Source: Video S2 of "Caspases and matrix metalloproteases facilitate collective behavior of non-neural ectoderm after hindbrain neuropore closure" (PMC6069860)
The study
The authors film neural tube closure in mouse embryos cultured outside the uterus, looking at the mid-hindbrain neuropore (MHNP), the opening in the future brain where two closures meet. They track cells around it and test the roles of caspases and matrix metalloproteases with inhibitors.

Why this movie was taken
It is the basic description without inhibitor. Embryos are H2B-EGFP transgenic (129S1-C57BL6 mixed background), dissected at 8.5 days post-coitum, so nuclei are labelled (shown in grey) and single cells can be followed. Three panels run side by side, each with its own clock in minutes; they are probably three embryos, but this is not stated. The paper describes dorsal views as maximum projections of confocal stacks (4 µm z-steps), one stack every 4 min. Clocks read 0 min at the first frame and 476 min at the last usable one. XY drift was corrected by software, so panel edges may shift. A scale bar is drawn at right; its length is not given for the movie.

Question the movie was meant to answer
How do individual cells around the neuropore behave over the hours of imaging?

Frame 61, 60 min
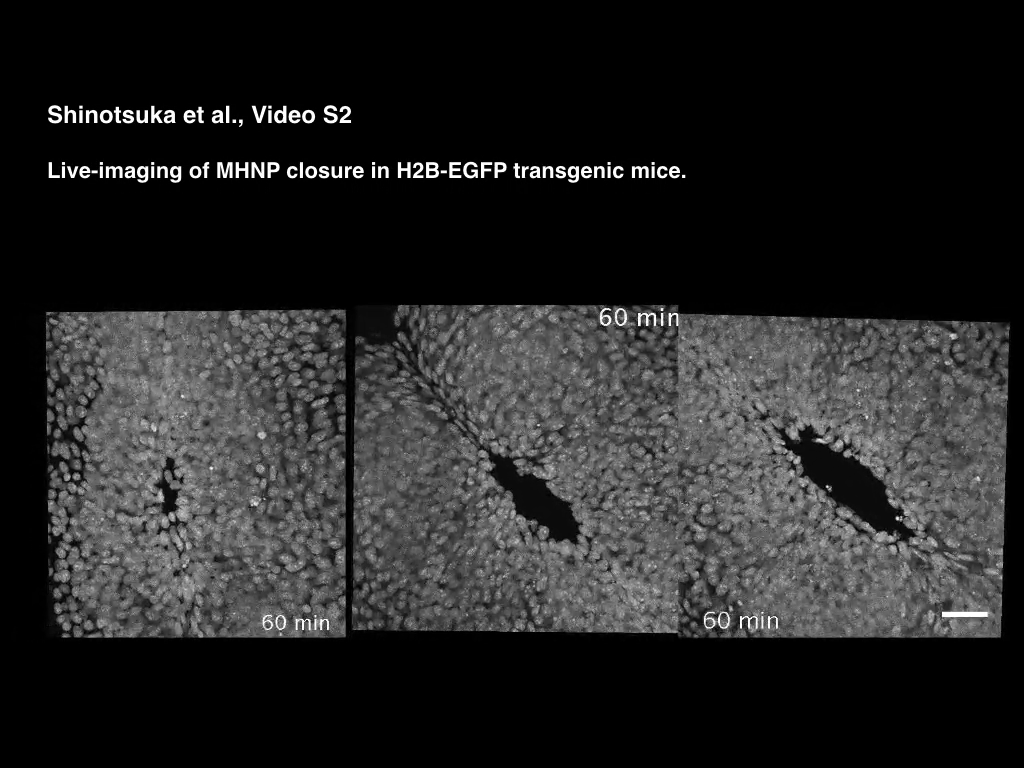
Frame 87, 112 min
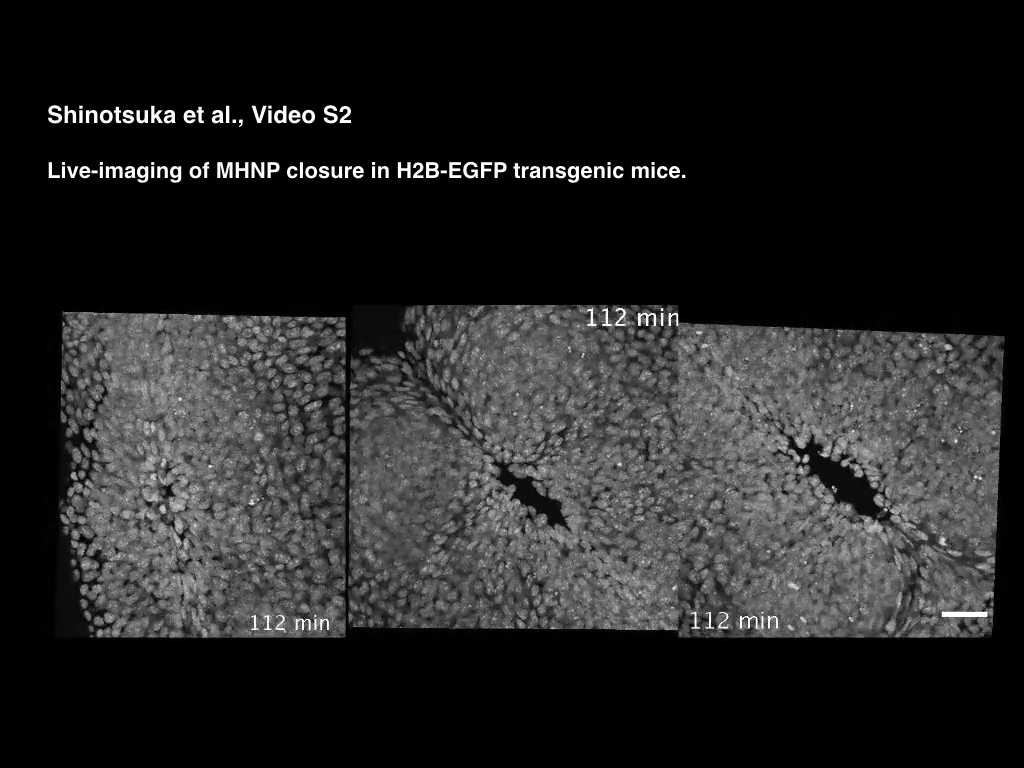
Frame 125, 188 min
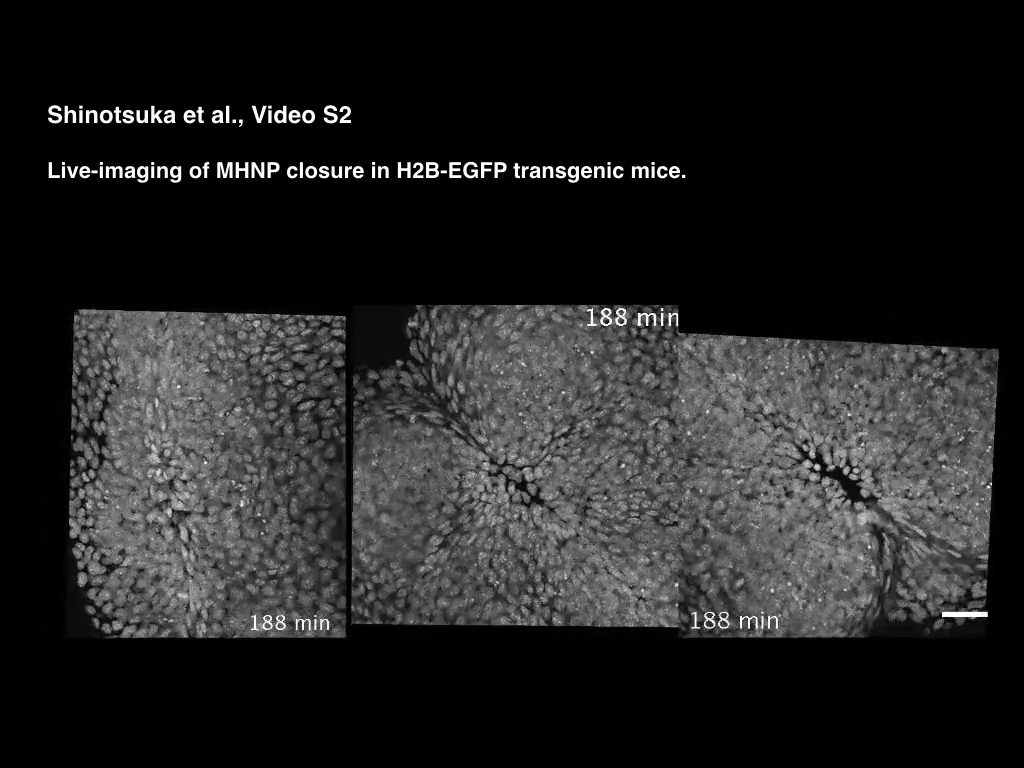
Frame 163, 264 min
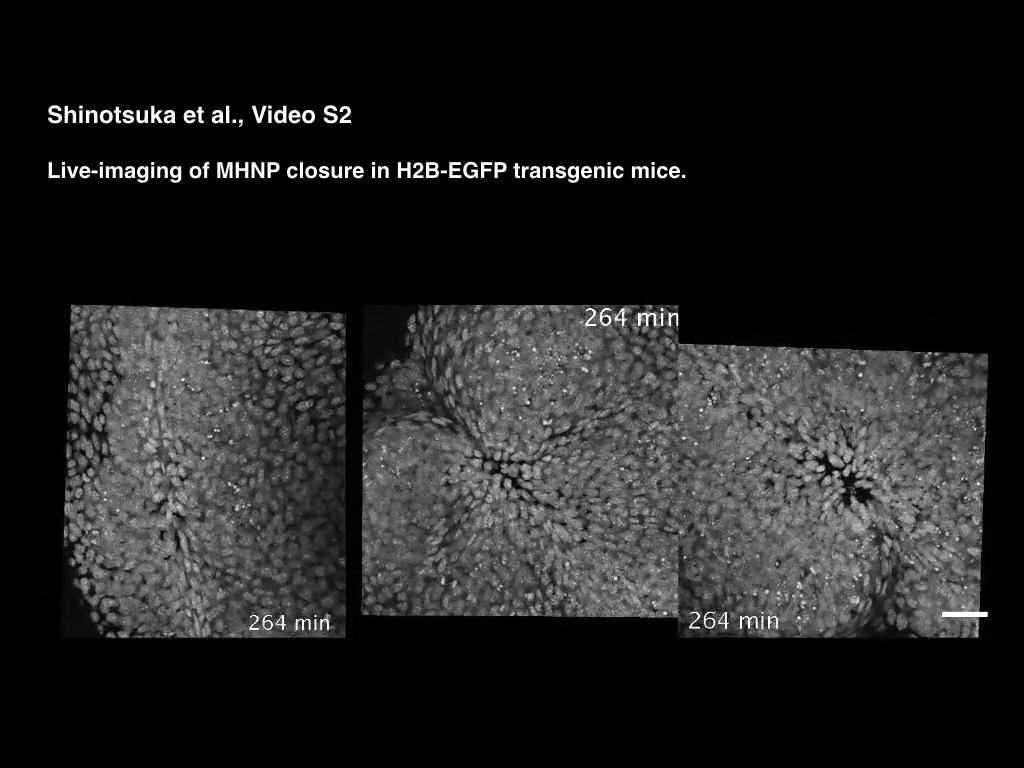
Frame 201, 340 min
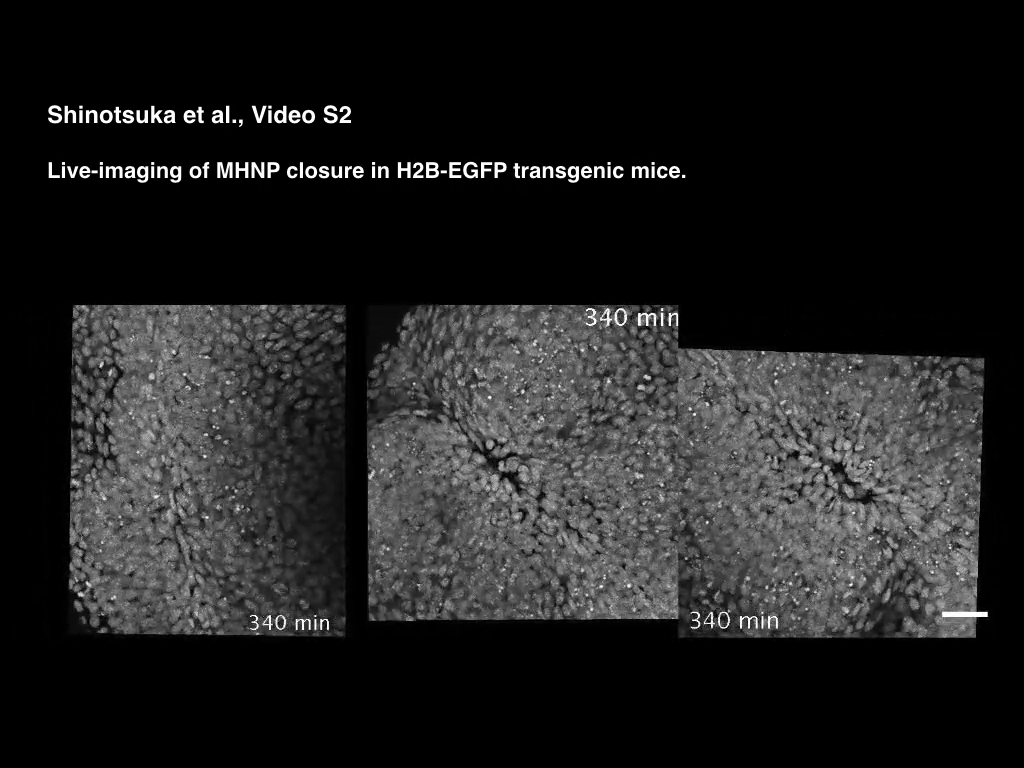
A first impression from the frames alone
Surrounding tissue stops converging and starts spreading at nearly the same clock time in three embryos at different stages of closure. Seen: the flanking tissue converges until about 160-176 min in all three panels and then spreads. At that time the first gap has already gone (about 140 min), the second is breaking into pockets and the third is still an open slit. Inference: if closure ended the inward pull, the reversal should follow each embryo's own closure. Timing set by the clock instead suggests something shared, such as relaxation after dissection, swelling or growth in culture, lumen pressure or a developmental timer. It also suggests that part of the fast early closure uses a tissue-wide contraction separate from the rim. Caveat: the panel outlines tilt and change shape over the same hours, so drift correction or a change in embryo tilt could contribute.

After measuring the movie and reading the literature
Tissue can spread before the brain opening closes
In filmed mouse embryos the tissue around the last opening of the future brain first draws together and then spreads, and in two of nine filmed panels (one untreated, one drug-treated) the spreading clearly began while the opening was still there, so complete closure is not always needed to start it; why it starts was not tested.

The tests that would decide this (3D areas, and imaging begun at different delays after dissection) cannot be run on projected movies. What follows concerns apparent area only; no cause was tested.

The last opening of the mouse hindbrain shrinks as tissue moves toward it. The authors report that cells move away again after closure. The first reader saw the surrounding tissue switch at nearly the same clock time in three embryos whose gaps were at different stages.

The switch is present in all three. Optical flow, tested on known area changes, shows the tissue alone contracting by 0.10-0.18 log units and then expanding. Turns fall at 176, 144 and 164 min, and at 180, 144 and 168 min by independent template matching. Minima are broad, so 160-176 min is too exact. Drift correction was a rigid rotation. The gaps fell to 5% of maximum at 88, 164 and 304 min. Against a uniform switch, flank sectors of panel 3 turned at 204 and 384 min and the two axes of panel 1 at 108 and 328 min.

The other movies divide the interpretation. Counting all nine panels, spreading clearly began with the gap open, after a clear contraction, in two: S2 panel 3 (12% of gap left) and one GM6001-treated embryo (10-20%). Two turned at a small residual gap of about 5-7%, which closure-linked timing could explain. One, S2 panel 1, turned after closure. Four had weak signal or no reversal, among them a SCAT3 control that spread throughout with its gap open. So complete closure is not always required, but most panels do not decide it. The shared clock fails as a general rule: other panels turn at 40-208 min, several poorly resolved.

The best account is a fading contraction over a steady expansion. In S2, tissue contraction decays over 86-111 min while gap area decays over 24, 51 and 69 min, which hints that wider tissue and rim are partly separate; yet the fit misses panel 3's turn by about 50 min. Tilt, doming or groove unfolding may contribute.

The paper reports gathering and release but defines closure as the moment of closest gathering, so it could not see the two come apart; its Fig. 4 shows treated cells separating beside an open gap, uncommented. The nearest later study, Maniou and colleagues, describes purse-string and crawling, with no reversal in the passages read. Five searches found no earlier report. What remains is modest: 'after closure' may not always describe when spreading starts.

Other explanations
1. Shared clock (time in culture or developmental timer). For: three S2 turns within about 30 min, similar tissue decay times, differing gap rates. Against: other panels turn at about 40-208 min or do not contract (some weak); n = 3; broad troughs; delay from dissection to frame 1 not given. The needed test (start imaging at different delays) cannot be run here. About 15%.

2. Reversal follows each embryo's closure, or near-closure (the paper's reading). For: S2 panel 1 turns after closure, S2 panel 2 and zVAD_2 at about 5-7% residual gap; rim crowding at the navel could be the trigger before the dark gap is gone. Against: S2 panel 3, GM6001_1, and expansion in SCAT3 control with an open gap. GM6001 is an inhibitor that the paper says impairs these movements, so it is not a clean control. About 25%.

3. Projection artefact (tilt, sinking, doming, groove unfolding). For: panel 1 darkens on its right from about 264 min, panel outlines rotate, panel 1 axes turn at 108 and 328 min, no depth data. Against: both axes contract and expand in panels 2 and 3, and the paper's 3D cell distances show gather-then-release. Main cause about 25%; partial contribution likely.

4. Drift-correction or flow artefact. Against: rigid rotation, validation, template matching. Under 5%.

5. Gap threshold counts dark grooves as gap. Likely below about 3% of maximum and for SCAT3 (noisy: 690 to 1237 px in zVAD); does not explain S2 panel 3 or GM6001_1.

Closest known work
PMC6069860 (opened; the source, and the nearest): same gather-then-release. It defines closure as maximum gathering and follows rim cells. What is left as new: flank-tissue area measured against physical gap area, and net spreading starting with the gap open in 2 of 9 panels.
PMC8126771 (Maniou 2021; opened, passages read): purse-string plus directional cell motion, wide displacement around the rim by PIV, underlying lateral walls a constant distance apart. The passages read report no reversal during closure; its movies and supplement were not seen.
PMC7618324 (not opened, start of abstract only): chick dorsal hindbrain thins under lumen pressure after closure.
PMC7614165 (not opened, start of abstract only): live imaging of mouse neural tube zippering.
Five searches found no report of tissue expansion beginning before neuropore closure; this is a limited search.

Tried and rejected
Needed tests that cannot be run here: 3D areas from raw stacks; alignment to time since dissection; imaging started at different delays; embryos already closed at the start.
Came out against the finding: common clock near 170 min in other movies; uniform switch of the field or flanks; S2 panel 1 turns only after its gap closed; circle measure spreads over 64 min; two-process fit misses the panel 3 turn by about 50 min.
Rejected as causes: drift-correction scaling; flow bias; pure inflow into the gap, since tissue-only area also falls by 0.10-0.18 log units.
A check printed nothing (only panel 1 was saved); panel 2 was recomputed in a check.

